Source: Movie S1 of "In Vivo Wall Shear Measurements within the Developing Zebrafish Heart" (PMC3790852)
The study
The authors film blood flow in the hearts of living, anaesthetised zebrafish embryos (3 to 6 days post-fertilisation) by high-speed brightfield imaging, and develop a label-free way to measure shear at the heart wall.

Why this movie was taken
It shows the method applied over one complete cardiac cycle, as 100 time points. The brightfield image (grey) shows the heart from below, including the ventricle and the ventricular-bulbar valve region. Black arrows are blood velocity from particle image velocimetry, with red blood cells as tracers; only some arrows are drawn. The coloured outline is the inner heart wall, taken as the limit of the blood cells; its colour gives wall shear rate (s−1), apparently blue low to red high (no colour bar visible). Recorded at 2000 frames per second for 2 s (about 4 cycles), with velocities binned into 100 segments of the cycle and averaged. Raw pixel size 0.28 µm; no scale bar or clock is visible. The age of this fish is not stated; no treatment is mentioned beyond anaesthetic.

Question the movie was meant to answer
How do blood velocity and wall shear vary in space and time over one cardiac cycle?

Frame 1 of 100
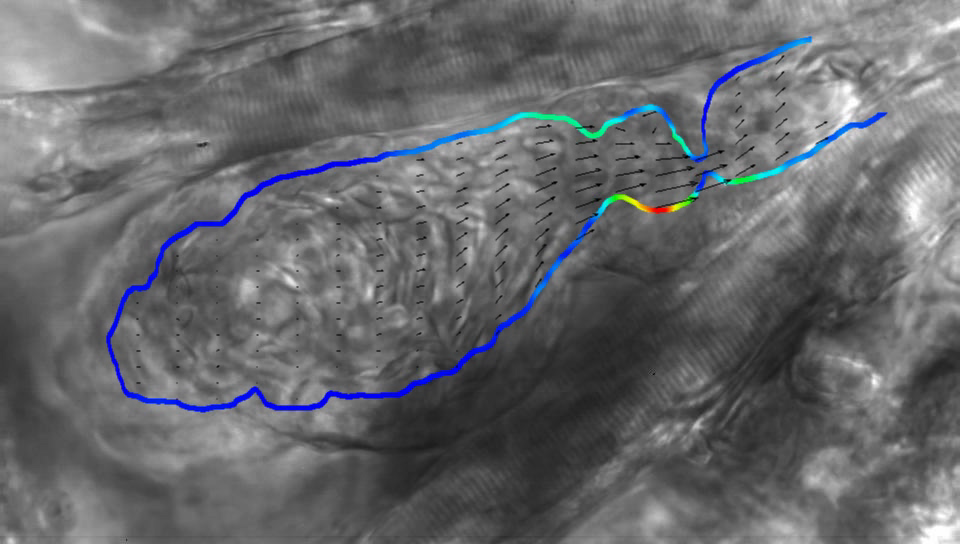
This is the ventricle of a living zebrafish embryo emptying into the bulbus arteriosus, the elastic chamber that is known to smooth each pulse on its way to the gills. In the normal cycle the atrium fills the ventricle, the ventricular myocardium contracts, and the outlet valve opens for ejection and then closes against backflow. The endocardium lining these chambers senses shear from the blood, and in other zebrafish work such forces help shape the outlet valve (PMC6779468). Here the red blood cells serve as natural tracers, so the experiment can ask when and where that lining is sheared during one beat of roughly half a second.

The heart is now ejecting, probably early in systole, since the ventricle is still broad and packed with red cells while blood already streams out. Cells at the apex barely move, and velocity builds toward the outlet, as expected when volume displaced by the contracting walls converges on a narrowing channel. The outlet narrows twice: at a broad neck where the ventricular body ends, and at a much tighter gap farther along, with a pocket of red cells between them. Either could hold the valve leaflets. Shear is low around the apex and body and highest on one wall of that pocket, just before the tight gap. Beyond the gap, blood slows as the bulbus widens.

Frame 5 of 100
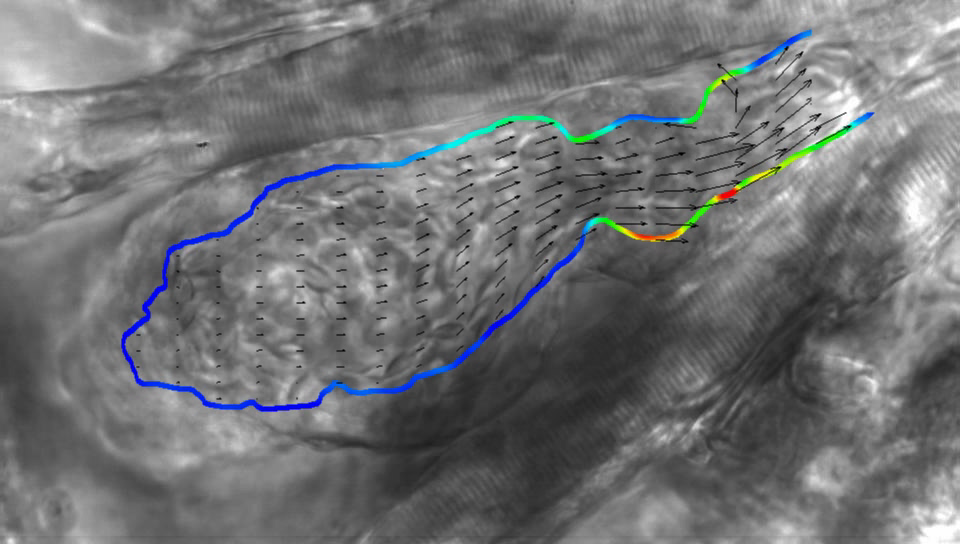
The tight gap at the outer end of the pocket opens within a single 5 ms step, widening more than fivefold, and the ventricle drives its blood into the bulbus. Either leaflets are being pushed apart or a collapsed bulbar inlet is being refilled; in both cases ventricular pressure has probably risen above the pressure beyond. The neck upstream, already open, changes much less. The red cell stream broadens across the gap almost at once, and cells in the bulbus speed up sharply.

The jet hugs one wall, so the steepest velocity gradient lies there; high shear spreads from the pocket along that wall past the opened gap, then shrinks back to shorter patches. On the opposite side, reversed vectors suggest a small eddy behind a fold or leaflet, though some cross the wall outline and may be tracking errors or tissue motion.

Blood in the mid-ventricle now moves toward the outlet as the apex draws slightly inward, consistent with myocardial contraction. The apical endocardium still experiences little shear.

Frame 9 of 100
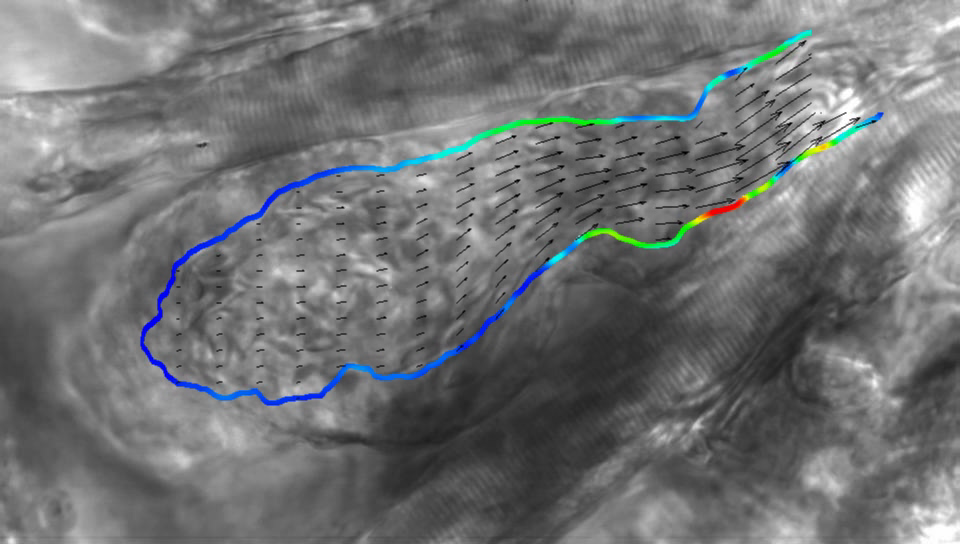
The ventricle has settled into strong ejection. Its apex and apical side walls move inward over about 20 ms, and blood gains speed as it converges on the outlet. The apical cells still creep, probably because each cross-section carries only the volume displaced upstream of it, and little wall lies behind the apex.

The outlet neck widens as the ventricular body shrinks, its indented wall flattening. Incoming blood is probably distending a segment that has not yet contracted strongly, although the blood-cell boundary could also shift as cells fill a cell-poor margin. Wall shear in the pocket just beyond the neck falls, consistent with a gentler velocity gradient there, while a flickering high-shear patch persists farther along the same wall, where the stream turns into the bulbus.

Opposite it, the reversed vectors flare once at the start and then fade, and for the last 10 ms flow is nearly uniformly forward. An eddy, tissue motion or tracking error could each have produced them.

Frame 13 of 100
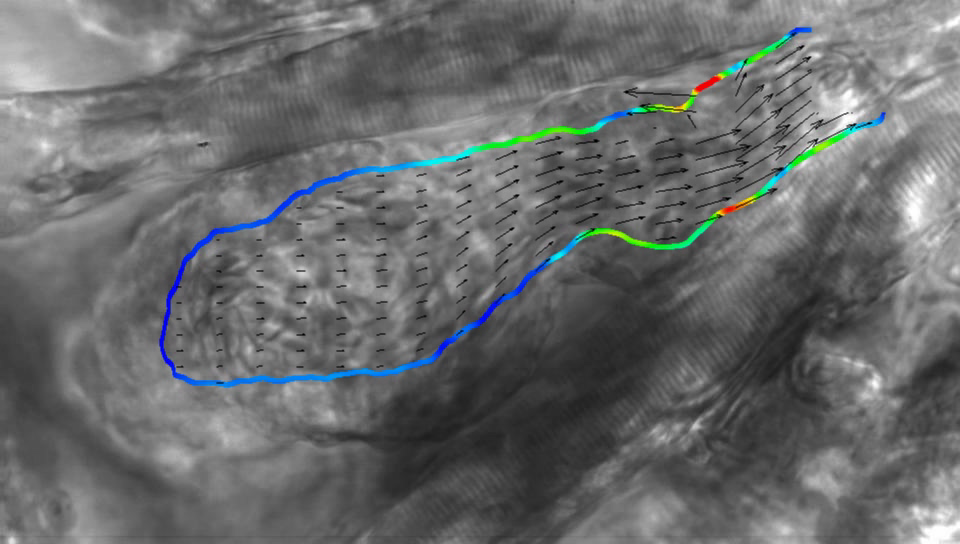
The ventricle keeps ejecting at a roughly steady rate, and its apical end is now being emptied. Over about 20 ms the apex draws toward the outlet, while the notched lining along one apical side smooths into a nearly straight edge. Contracting myocardium is probably squeezing blood out of small recesses there, perhaps between early trabeculae (the muscular ridges that form in the ventricle at these ages). Because the outline marks only the limit of the red cells, cells clearing from the wall could also smooth it. The apical cells move forward together and slowly, so their lining still feels little shear.

Shear stays high along the wall where the stream turns into the bulbus. On the opposite wall, the reversed vectors and a high-shear patch return and then come and go, so they are not only part of the initial opening. The longest reversed vector lies outside the lumen, and neighbouring blood still runs forward. This makes tissue flutter or mistracking likelier than true backflow, and the shear reading there is doubtful.

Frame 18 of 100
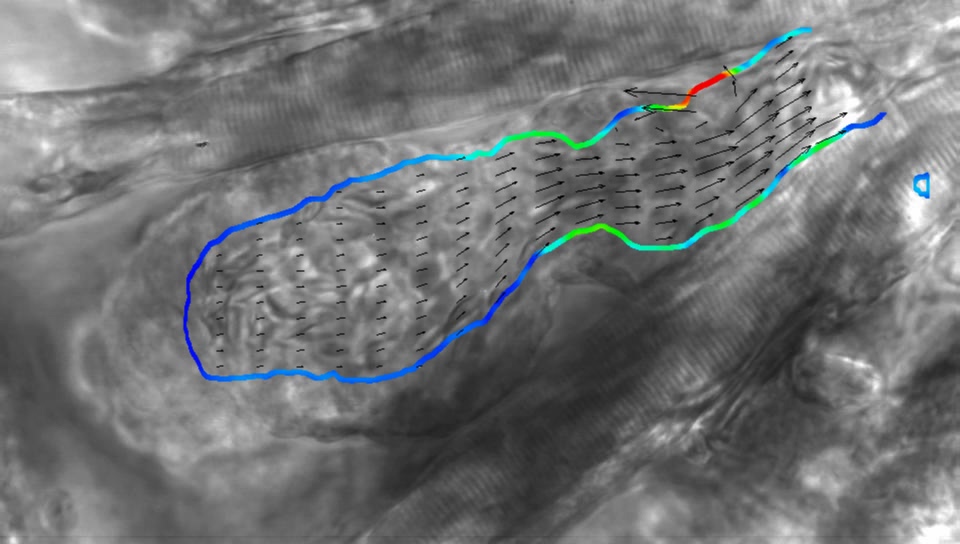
The ventricle is still ejecting, but the outflow is starting to weaken: over these 25 ms the blood-filled ventricular area shrinks at little more than half its previous rate. The apex nevertheless keeps drawing toward the outlet. In the first 10 to 15 ms, a notch deepens in the wall where the ventricular body meets the outlet, narrowing the neck that had widened earlier and leaving a distinct pocket of packed red cells beyond it; the notch then eases. Myocardium around the neck is probably tightening later than the apex, although red cells drawing away from the wall could also create the notch.

The narrower neck does not raise wall shear there. Farther along, where the stream turns into the bulbus, the high-shear patch fades to moderate levels and nearby forward velocities shorten. All of this suggests that ejection is slowing as less blood remains to be displaced. Blood still runs forward across the channel, so the outlet remains open. The opposite patch stays high, but the same suspect reversed vectors persist beside it.

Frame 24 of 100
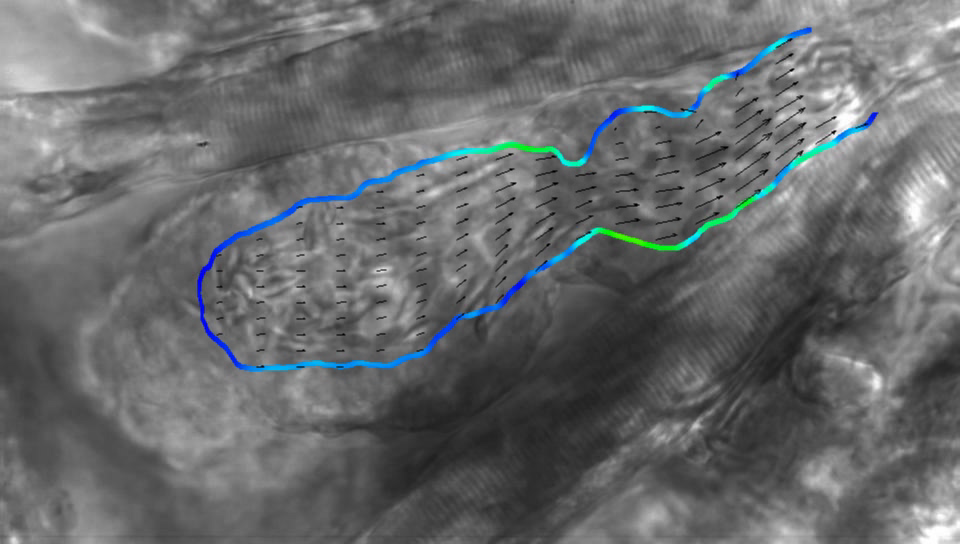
The ventricle sustains ejection through this roughly 30 ms, at the reduced and still slowly falling rate. The apex keeps retreating toward the outlet, more slowly than before, and becomes narrower and rounder. A wider pale zone lies between the red cells and the heart's outer surface, probably myocardium thickening as it shortens, perhaps with some cell-free space. The apical lining still feels low shear.

The neck width fluctuates and ends only modestly tighter, mainly as the notch on one wall deepens. Blood still passes forward, favouring the opposite wall, where shear rises to a moderate peak halfway through the interval and then eases. Forward vectors shorten gradually in the pocket and the bulbus, which fits a muscle with less blood left to displace rather than an obstruction.

Beyond the notch, blood in the sheltered side of the pocket moves slowly. Shear there jumps between high and low, falling when the reversed vectors shrink, so its present drop is not evidence of valve closure.

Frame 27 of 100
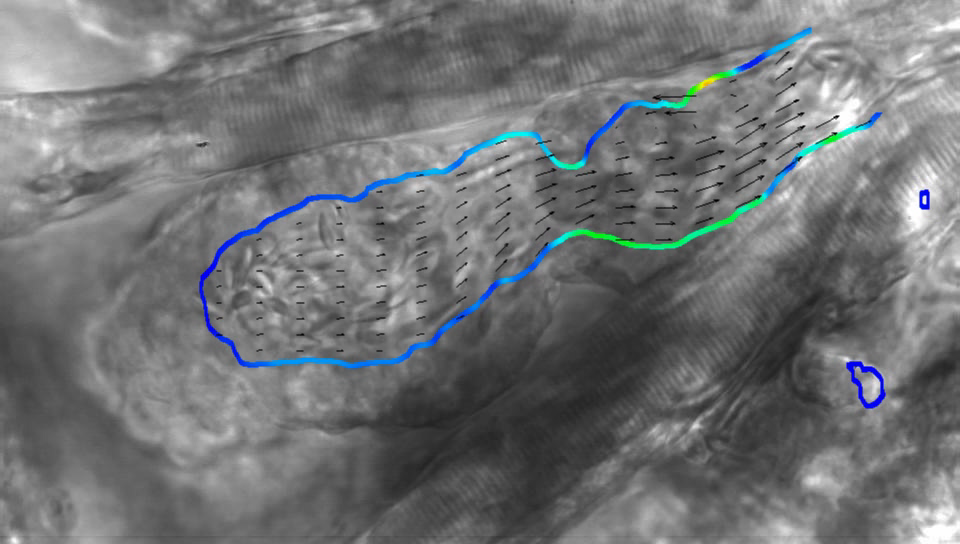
The ventricle's ejection continues to wane. Over about 15 ms, forward vectors stay shorter than before from the pocket into the bulbus, while the traced limit of the apical blood barely retreats. The heart's outer surface behind the apex keeps drawing in, so the myocardium there is probably still shortening even though the blood-cell boundary holds nearly still. Blood still runs forward across most of the channel, so the outlet remains open.

The neck does not tighten clearly. Its notch briefly flattens and returns, more like an unstable blood-cell boundary than a wall relaxing and contracting again. Upstream of it, shear eases late in the interval, consistent with slower flow, but the opposite wall of the pocket keeps its moderate shear because the stream still runs close to it.

The shear patch where the pocket meets the bulbus rises, vanishes and rebounds with the reversed vectors. Tissue could be fluttering there, but this on-off pattern is not evidence of sustained backflow.

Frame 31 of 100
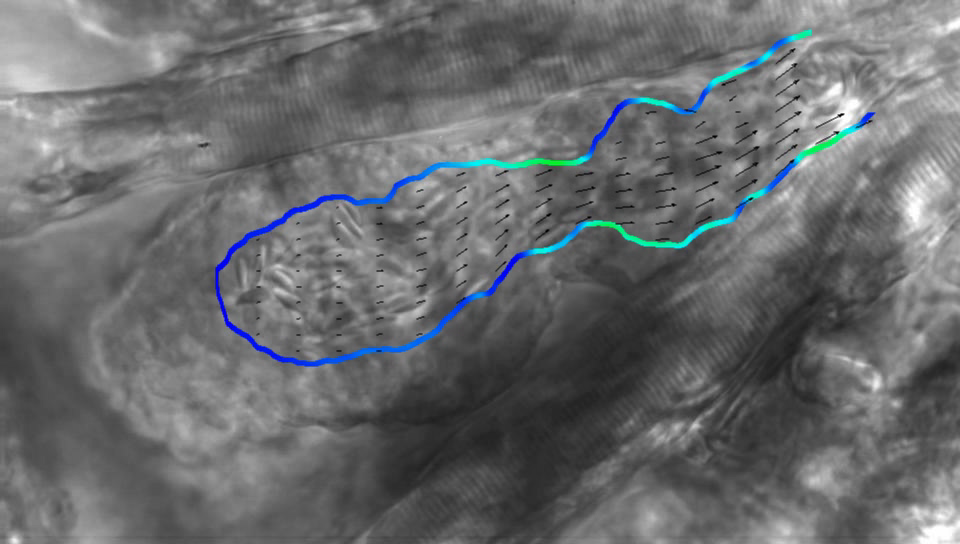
The ventricle now empties from both ends. Over about 20 ms the apex resumes its retreat at close to its early pace, and apical cells creep along with it, although the averaged vectors there are very short. Meanwhile the lining just upstream of the neck moves inward from both sides, bringing the bulge beside the notch level with it. The narrowest point hardly changes. This probably reflects late shortening of myocardium near the outlet as well as at the apex, with relaxation not yet evident, though red cells clearing from the margin could contribute to the last and sharpest part of the narrowing.

That inward movement keeps blood running forward through the neck. Shear climbs and holds along the indented wall there after its earlier dip; the gradient probably steepens because the stream now runs closer to that wall. Beyond it, forward vectors in the pocket shorten by the end and shear on its opposite wall eases, consistent with waning outflow.

The outlet is still open. The suspect reversed vectors and their shear patch keep flickering, so they show no onset of closure.

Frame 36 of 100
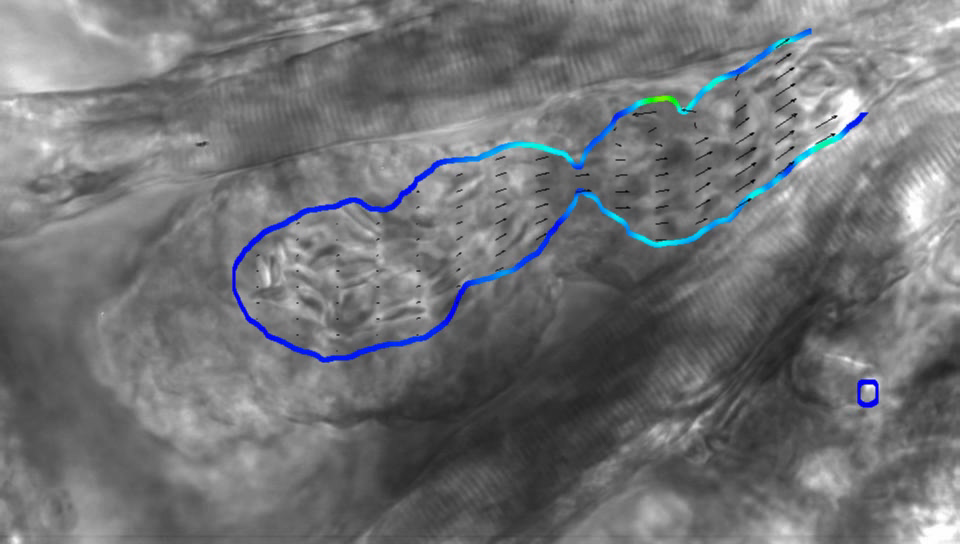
The ventricle's outlet is now closing while a remnant of ejection passes through it. Over about 25 ms the neck holds its width at first and then pinches from both sides within the last 10 ms, to about a third of its earlier width. Forward vectors there shorten and shear falls along both sides, so flow must be dropping faster than the channel tightens.

The apex keeps retreating while its cells slow steadily, so the ventricle is still shortening weakly rather than relaxing. Just upstream of the neck, the blood boundary jumps outward in one 5 ms step and then creeps inward again, more like cells refilling a cell-poor margin than a wall letting go.

Beyond the neck, blood still runs forward faster than the inflow. The symmetric, funnel-shaped pinch suggests leaflets meeting at the neck, which makes it the better candidate for the valve and places the pocket on the arterial side, where elastic recoil could sustain outflow. A muscular constriction remains possible. The suspect reversed vectors still flicker, and no backflow crosses the neck.

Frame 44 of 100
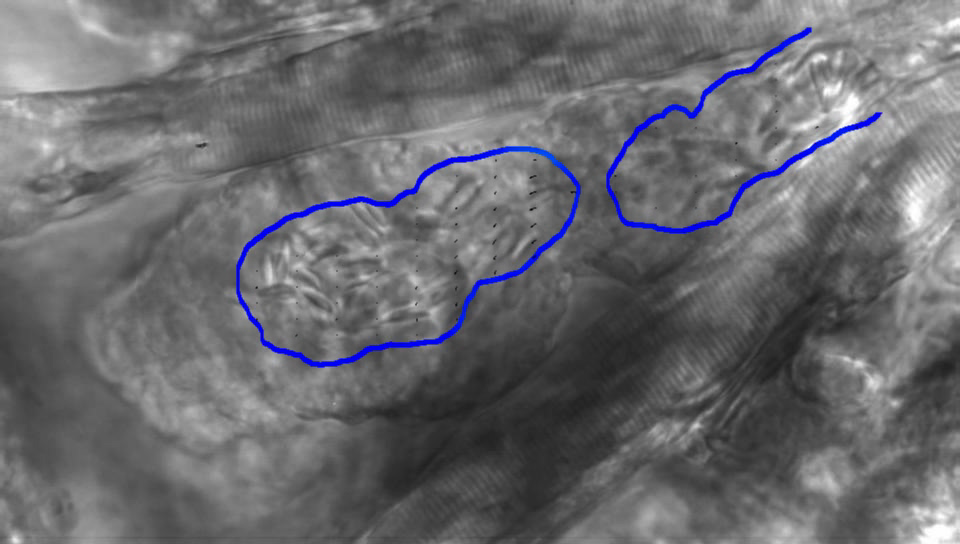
The outlet valve closes and the ventricle passes from ejection into early relaxation. Within about 5 ms the red cell columns of ventricle and bulbus separate. A thread reconnects them for about 10 ms, perhaps a tracing flicker, before a cell-free gap persists. This supports placing the valve at the neck, with apposed leaflets probably filling the gap.

Ventricular flow falls almost to zero for about 10 ms, then blood at the outlet end moves back toward the apex as that end becomes broad and rounded. The blood-filled area grows by roughly a tenth during this reversal, so the blood is not only being shuffled: closing leaflets may bulge into the ventricle, blood may enter from outside the plane, or a little may leak back. Backflow through the outlet is reported in zebrafish younger than about 6 days (PMC6779468), but no red cells are seen crossing the gap here. Atrial filling is not yet evident.

The bulbus keeps draining forward clearly for about 20 ms after the first separation and shrinks slightly, consistent with elastic recoil. Its flow then slows to a creep, with a faint backward drift near the valve. The suspect reversed vectors vanish with the flow, so they depended on ejection. Shear is now low everywhere, apart from a slight rise where ventricular blood reverses.

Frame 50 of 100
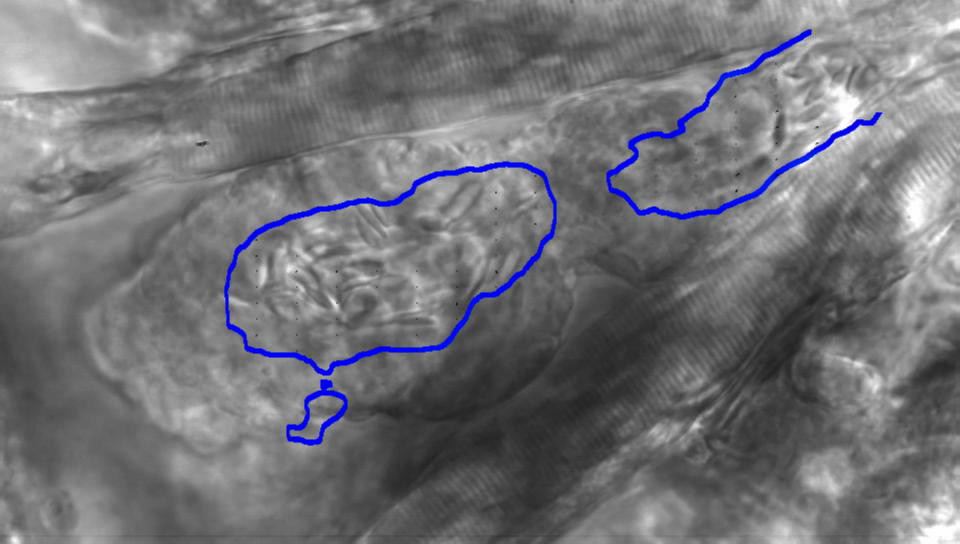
The ventricle is relaxing with its outlet shut, and its red cells shift toward the apex with little change in the area they fill. Over about 30 ms the brief reversal near the valve dies away, the outlet end rounds off and draws back, and the apical boundary moves slightly outward. Falling wall tension probably lets blood redistribute inside a nearly closed chamber. The cell-free gap persists and widens, so the valve shows no sign of leaking.

A small pocket of red cells is outlined in the pale zone beside the ventricular body, grows, and almost joins the main lumen. Relaxing myocardium could be reopening a recess between early trabeculae, supplied from outside the focal plane, and early inflow from the atrium is an alternative; no directed stream is seen, and an outline drawn around such faint motion may not be reliable.

The bulbus is still emptying slowly. Its red cells drift steadily downstream, covering a substantial part of a cell length, and its valve end shrinks. This is the slow tail of its elastic recoil, which keeps blood moving toward the gills while the ventricle is shut off; wall shear is only slight. Cells clearing from its margin could exaggerate the shrinkage.

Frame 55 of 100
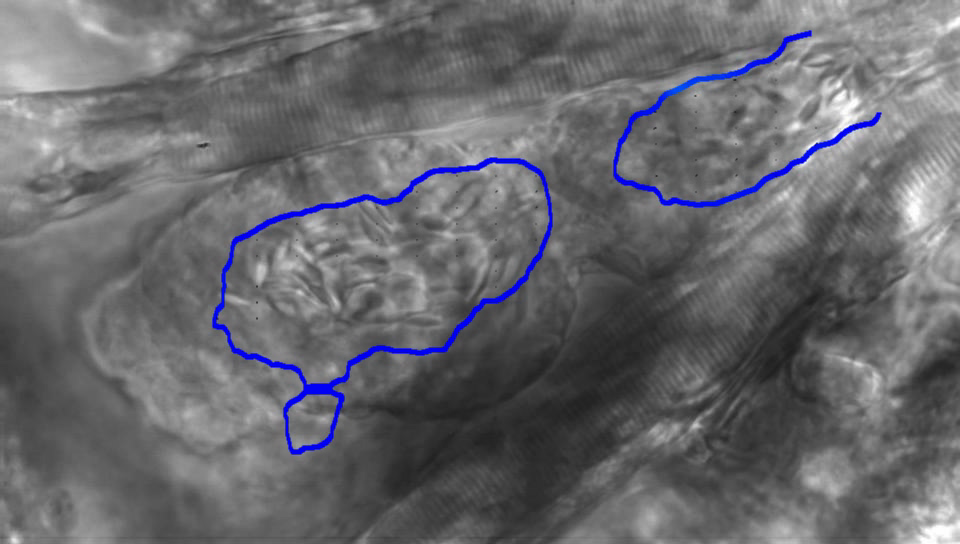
The ventricle stays in a quiet, nearly isovolumic phase of relaxation. Over about 25 ms its main lumen barely changes, apart from a slight outward bulge at the apex, and its blood is almost still until, in the last 10 to 15 ms, it starts to creep as a body toward the outlet. The gap at the outlet persists, so the valve is holding, and no directed stream yet shows atrial filling. The side pocket joins the lumen, shrinks to fragments and rejoins; a recess may be there, but its changing outline is not reliable evidence of it opening.

The bulbus goes on draining. Its red cells keep drifting downstream, the margin opposite the valve side moves inward, and weak shear appears along one wall. Within about 10 ms its tapered, notched valve end also becomes blunt in outline, as slow cells along that wall are picked up again; leaflets shifting could contribute. The flow is far below ejection but directed, so the elastic wall is probably still recoiling and passing stored blood on toward the gills.

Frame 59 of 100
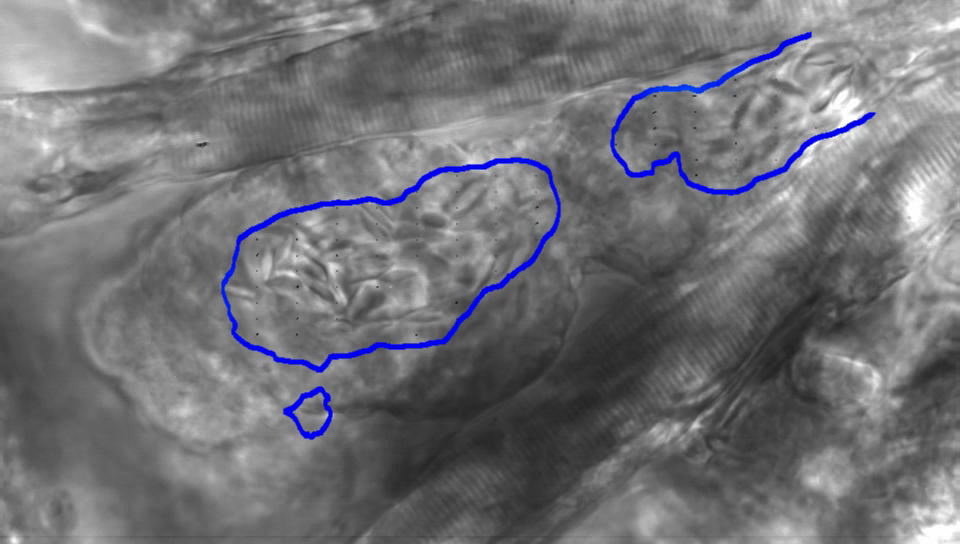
The ventricle remains in slow relaxation with its outlet shut, but it is no longer completely still. Over about 20 ms its red cells keep their arrangement while creeping together toward the outlet, the outlet end edges slightly toward the valve, and the heart's outer surface at the apex starts to move the other way. The chamber is therefore probably beginning to lengthen as tension falls. No atrial jet enters this plane, though slow inflow outside it remains possible, and the cell-free gap persists. The slight apical bulge disappears within 5 ms, so it was probably boundary flicker, as is the side pocket's renewed separation and regrowth.

The bulbus keeps draining at a creep, its red cells still drifting downstream while weak shear persists along one wall. A small indentation near the valve deepens abruptly in the last 5 ms. Elastic recoil could be pressing the lining inward as the chamber empties, a leaflet could shift, or red cells may be clearing locally.

